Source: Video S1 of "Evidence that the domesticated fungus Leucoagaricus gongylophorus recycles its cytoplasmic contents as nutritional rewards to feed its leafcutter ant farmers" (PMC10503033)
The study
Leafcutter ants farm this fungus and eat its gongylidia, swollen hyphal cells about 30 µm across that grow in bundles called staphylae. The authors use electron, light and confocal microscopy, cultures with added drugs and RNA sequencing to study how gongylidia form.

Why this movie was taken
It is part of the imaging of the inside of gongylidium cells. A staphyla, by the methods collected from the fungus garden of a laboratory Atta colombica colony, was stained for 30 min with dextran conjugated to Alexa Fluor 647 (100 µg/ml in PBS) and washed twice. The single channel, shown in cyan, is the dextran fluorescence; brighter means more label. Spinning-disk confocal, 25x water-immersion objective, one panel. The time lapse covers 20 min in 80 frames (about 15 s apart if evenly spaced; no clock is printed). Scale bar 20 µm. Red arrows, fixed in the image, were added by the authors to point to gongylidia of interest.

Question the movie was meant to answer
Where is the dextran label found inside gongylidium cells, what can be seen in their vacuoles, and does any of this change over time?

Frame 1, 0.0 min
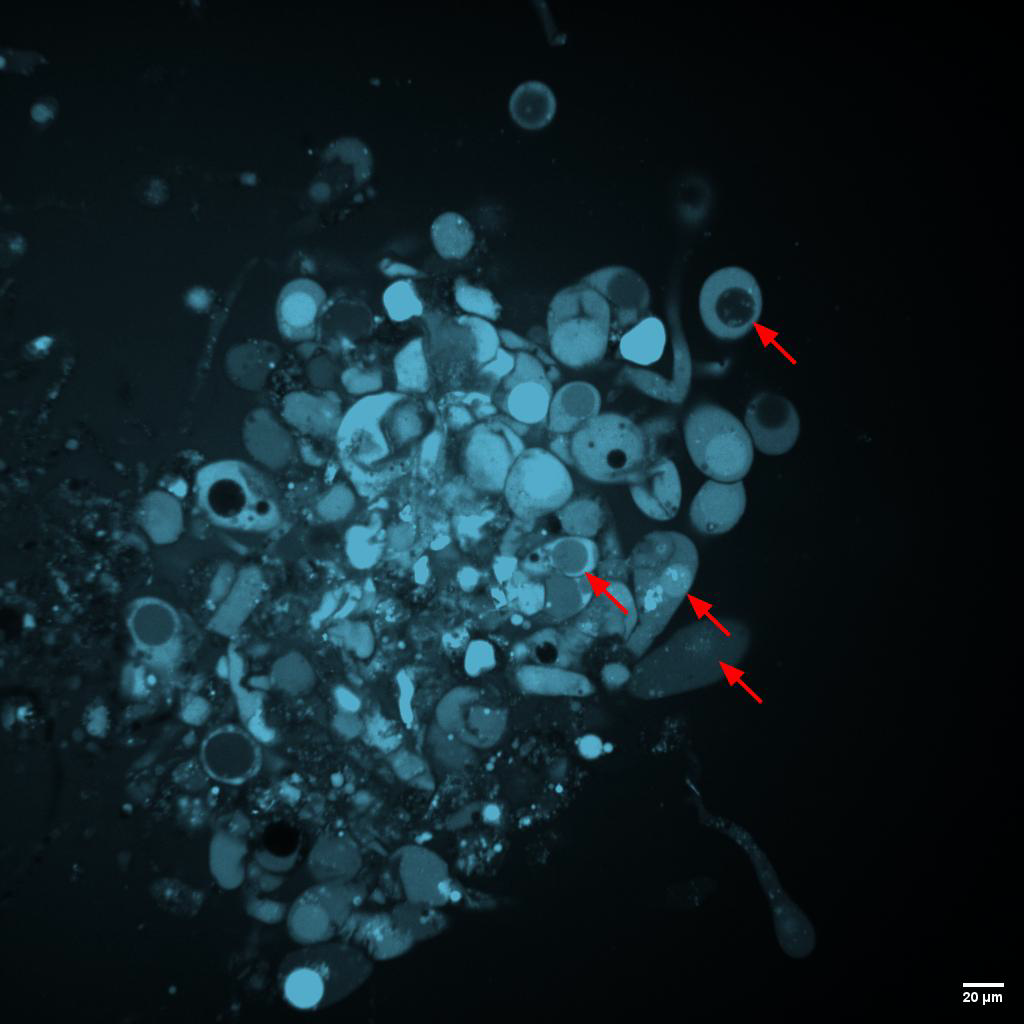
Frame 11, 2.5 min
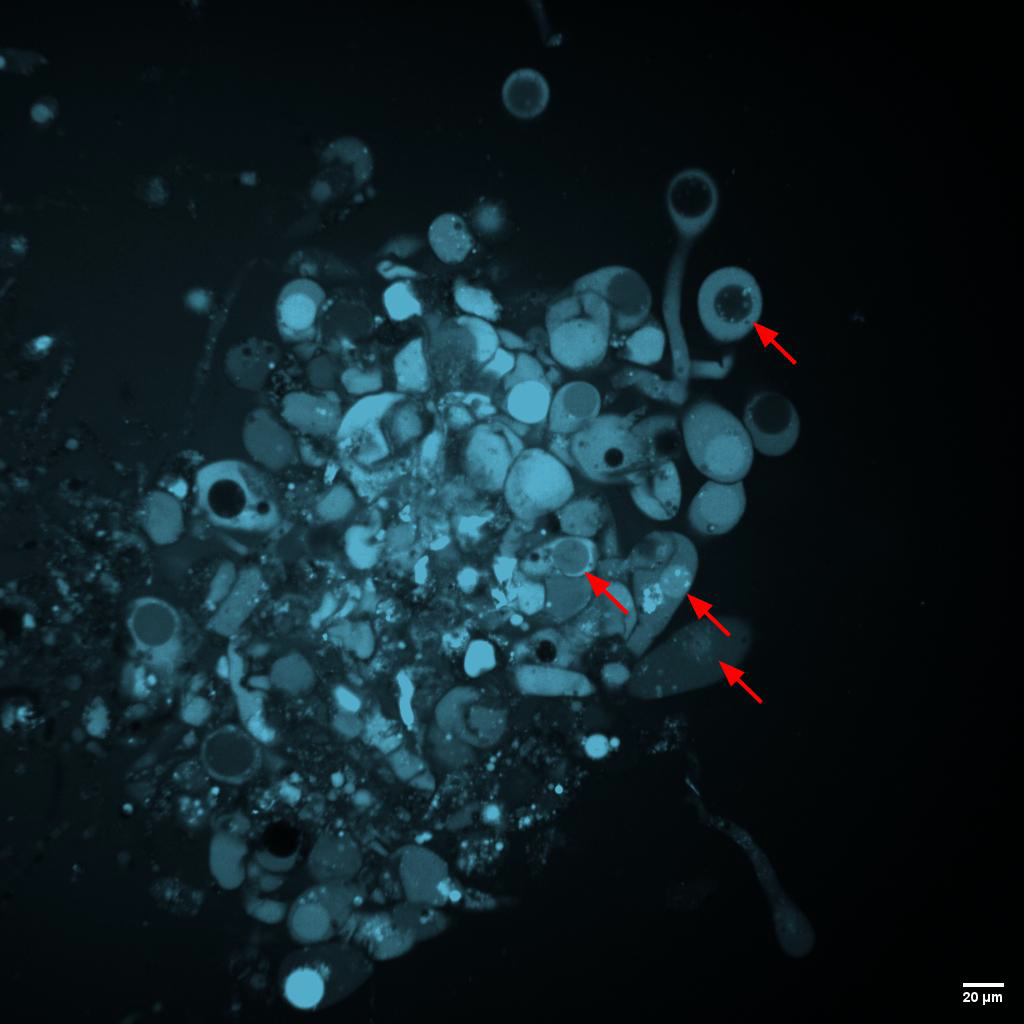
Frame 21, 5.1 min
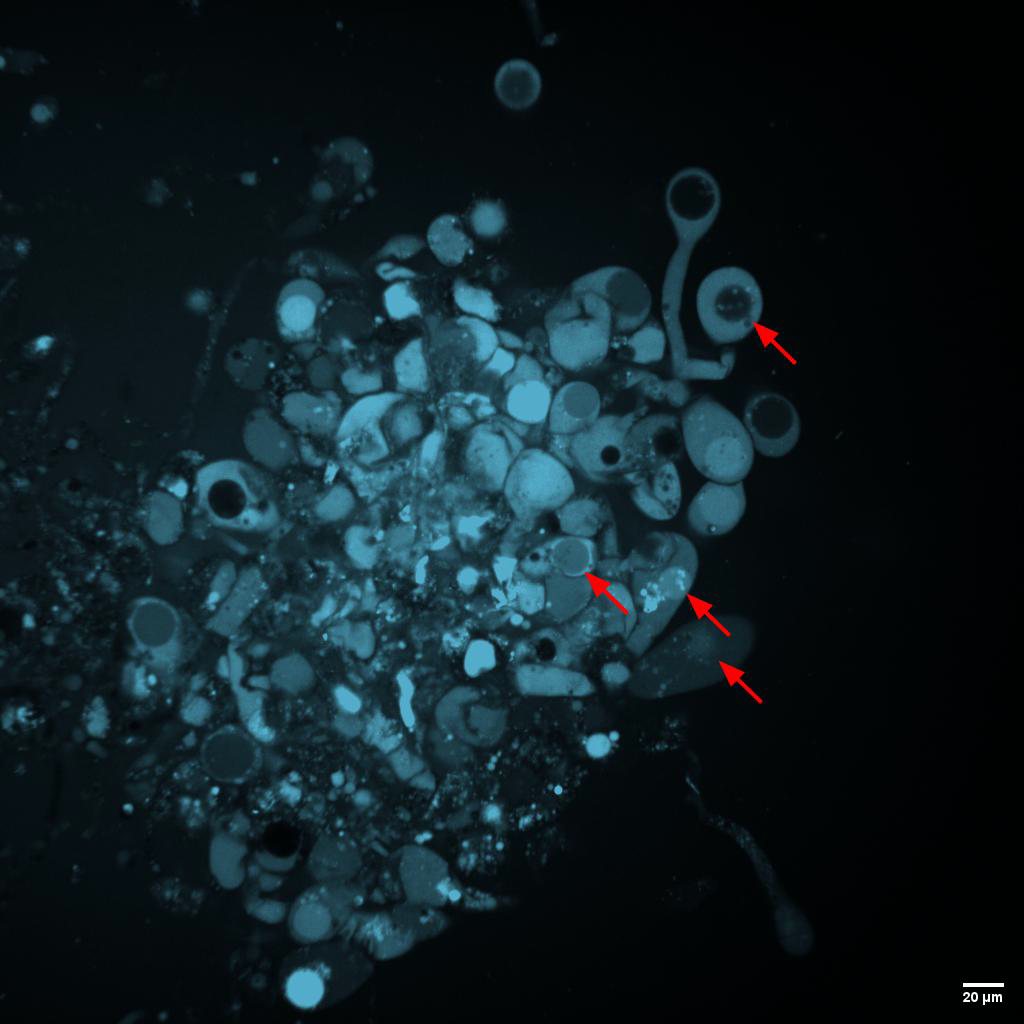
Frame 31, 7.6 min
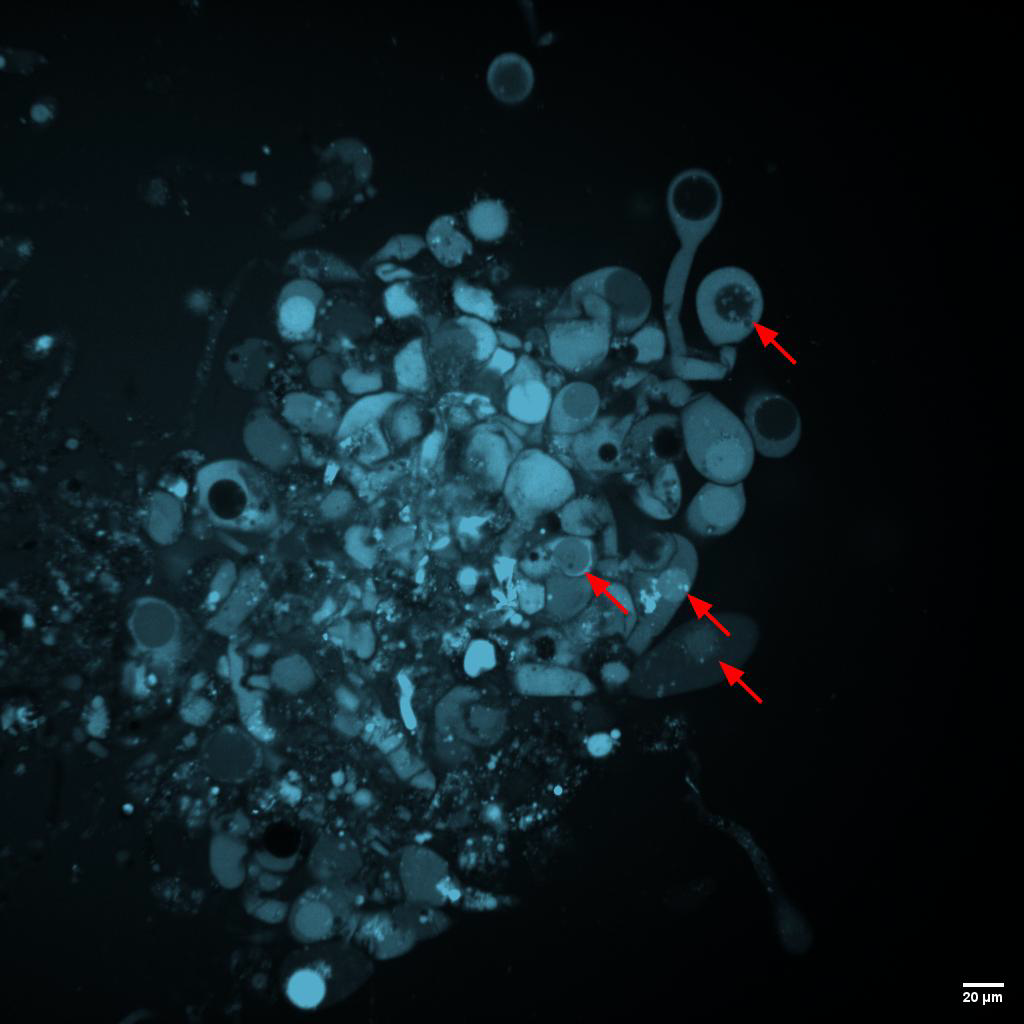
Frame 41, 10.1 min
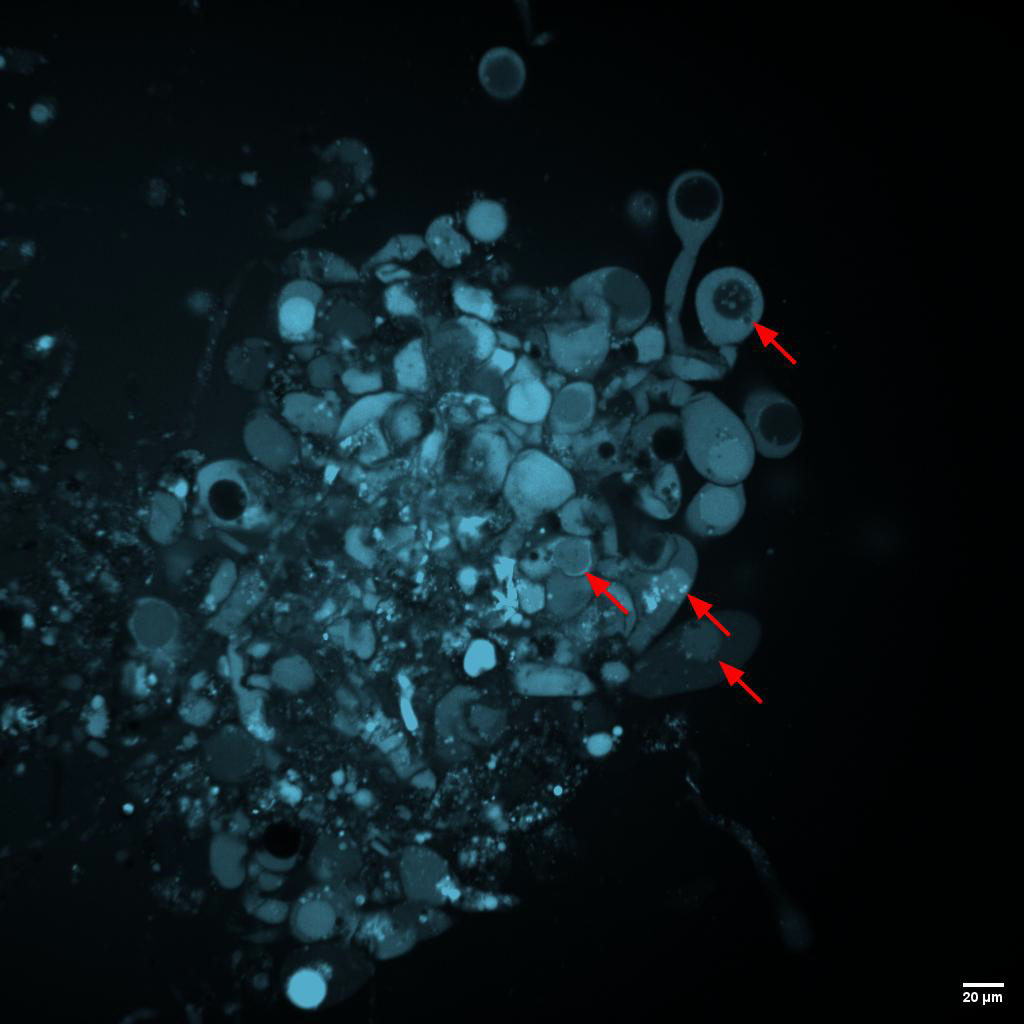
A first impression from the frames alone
A strongly labelled cell suddenly shrinks, as if it had still been under turgor. Seen: between about 0.5 and 1.3 min its labelled area falls from about 385 to 280 µm² and it dims, while its neighbours keep size and brightness. Established: a walled cell that loses turgor can recoil elastically. Inference: if this is recoil, the cell was still pressurised while full of signal, which fits poorly with label entering through a plasma membrane already grossly leaky. Resealing after loading, another entry route, or autofluorescence would fit better. The initial signal sits at the display ceiling, so part of the area loss could be a threshold effect.

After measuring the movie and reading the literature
A labelled fungal food cell abruptly deflates
One very bright swollen cell of the leafcutter ants' fungus holds its size for three frames, then within under a minute shrinks on one side and dims, as expected if it failed and leaked, but the movie cannot show whether its wall recoiled or that it had been under pressure.

Leafcutter ants eat swollen cells of their fungus, the gongylidia. In this film of a dextran-stained cluster, one very bright angular cell keeps its size for three frames, then deflates: 1692 px in frame 3, then 1551, 1390 and 1258 px, about 403 to 299 µm² (scale). The first reader's observation is right.

What it means is less certain. There is no wall dye, transmitted light, z-stack, viability dye or unstained control, so turgor, wall recoil and the route of label entry are untested.

A display effect is excluded. The cell is clipped until frame 4, but a falling peak would move the outline by a pixel or two all round. The top and left edges retreat 7-9 px while the right and bottom stay. Near neighbours do not move, and abruptly changed pixels rise from 358 to 1611 in one interval.

Three cells with abrupt label loss were examined. Two of three shrink as they dim: this cell and one at (333, 501). The second was never clipped and falls 16% in core brightness and 24% in area in one interval, with neighbours still to 0.1 px. Water loss alone should concentrate the label, so loss of label is the natural reading. The third, at (602, 742), falls from 123 to 66 with no change of outline. Label loss therefore does not require recoil.

The best account is failure of membrane or wall with loss of contents, about 65%. Whether the wall recoiled stays open, about 35%. On the left, granules follow the edge inward. At the upper right, faint material, 71 fading to 44 against 26-31 outside, lies within the old outline, as if contents had withdrawn from a wall that stayed. Two spots beside this cell brighten at the same step and fade, but no such rise surrounds the other two cells. Tilting out of the plane remains possible, about 20%; a body 200 µm away also moved at that step.

The paper does not mention the event. Its Fig 2E shows the cell afterwards. It does report burst gongylidia on old agar and blames turgor against thin walls. Sudden hyphal shrinkage read as pressure loss is published for drug-treated Aspergillus. What is left as new is small: single gongylidia caught losing label, with a measured course. It is a caution that some needle-teased cells were changing abruptly during imaging, so dextran labelling needs a viability dye and an unstained control.

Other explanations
1. Protoplast withdraws inside an unmoved wall after membrane failure (about 30%; a form of the explanation above). For: faint material in the vacated upper-right zone; label loss at fixed outline in 1 of 3 cells. Against: granules on the left follow the edge.

2. The cell rolled, tilted or sank out of plane (about 20%). For: the left margin becomes graded (150 deg, frames 5-8); the cluster changes slowly in depth; the second cell leaves view within a few frames; a bright body about 200 µm away moves 1.9 px at 3-4 and 1.6 px at 4-5, so something mechanical may have happened then. Against: right and bottom edges fixed, near neighbours still, core dims.

3. Osmotic plasmolysis without rupture (about 5%). Against: single cells at separate times, and dimming.

4. Squeezing by a neighbour (about 5%). A grey body lies at the upper right afterwards; the big cell above has no measured shift.

5. Bleaching or display threshold alone (under 3%). Against: one-sided retreat, stable neighbours, and an unsaturated second case.

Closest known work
Nearest: PMC6078979 (opened). Voriconazole-treated Aspergillus fumigatus shows 'a sudden subtle shrinking of the hyphae', read as cell integrity failure with loss of internal pressure, plus expulsive release of cytoplasm. Same: sudden shrinkage and loss of contents in time lapse. Differs: species, drug, GFP instead of external dextran.

PMC10503033 (opened, source): burst gongylidia and turgor inferred from fluid on old agar cultures. Differs: no single event filmed or described.

PMC2695808 (opened): laser-cut compartments of Schizophyllum commune, a basidiomycete, spill cytoplasm. Differs: deliberate cutting; no shrinkage in the passage read.

PMC8092280 (opened): turgor and hyphal growth; background. PMC12483630 (opened): gongylidium vacuoles; no match for burst, turgor, leak, rupture, dextran or shrink. PMC11069582 (not opened; abstract): drug-induced tip lysis.

Left as new: individual gongylidia losing label abruptly in this preparation, with a measured course for 3 cells.

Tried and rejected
Saturation as full cause: rejected. Global drift, focus jump, splice: rejected. Bleaching: rejected. Recovering the clipped peak from edge slope: failed (257 or 177 depending on blur). Released signal round the other two cells: not found. Proof of a fixed or moved wall: sectors disagree. Screen for abrupt dimming over 71-96 objects per 20-frame window (the same cells recur between windows): 14 flags; it refinds the two other cells, most flags are fluctuations or motion, and it misses the main cell because that is clipped at the start. It is therefore not a rate, and the flag at (198, 299), 112 to 97 to 91, was not followed up. The distant body that moved at the same step is unexplained.

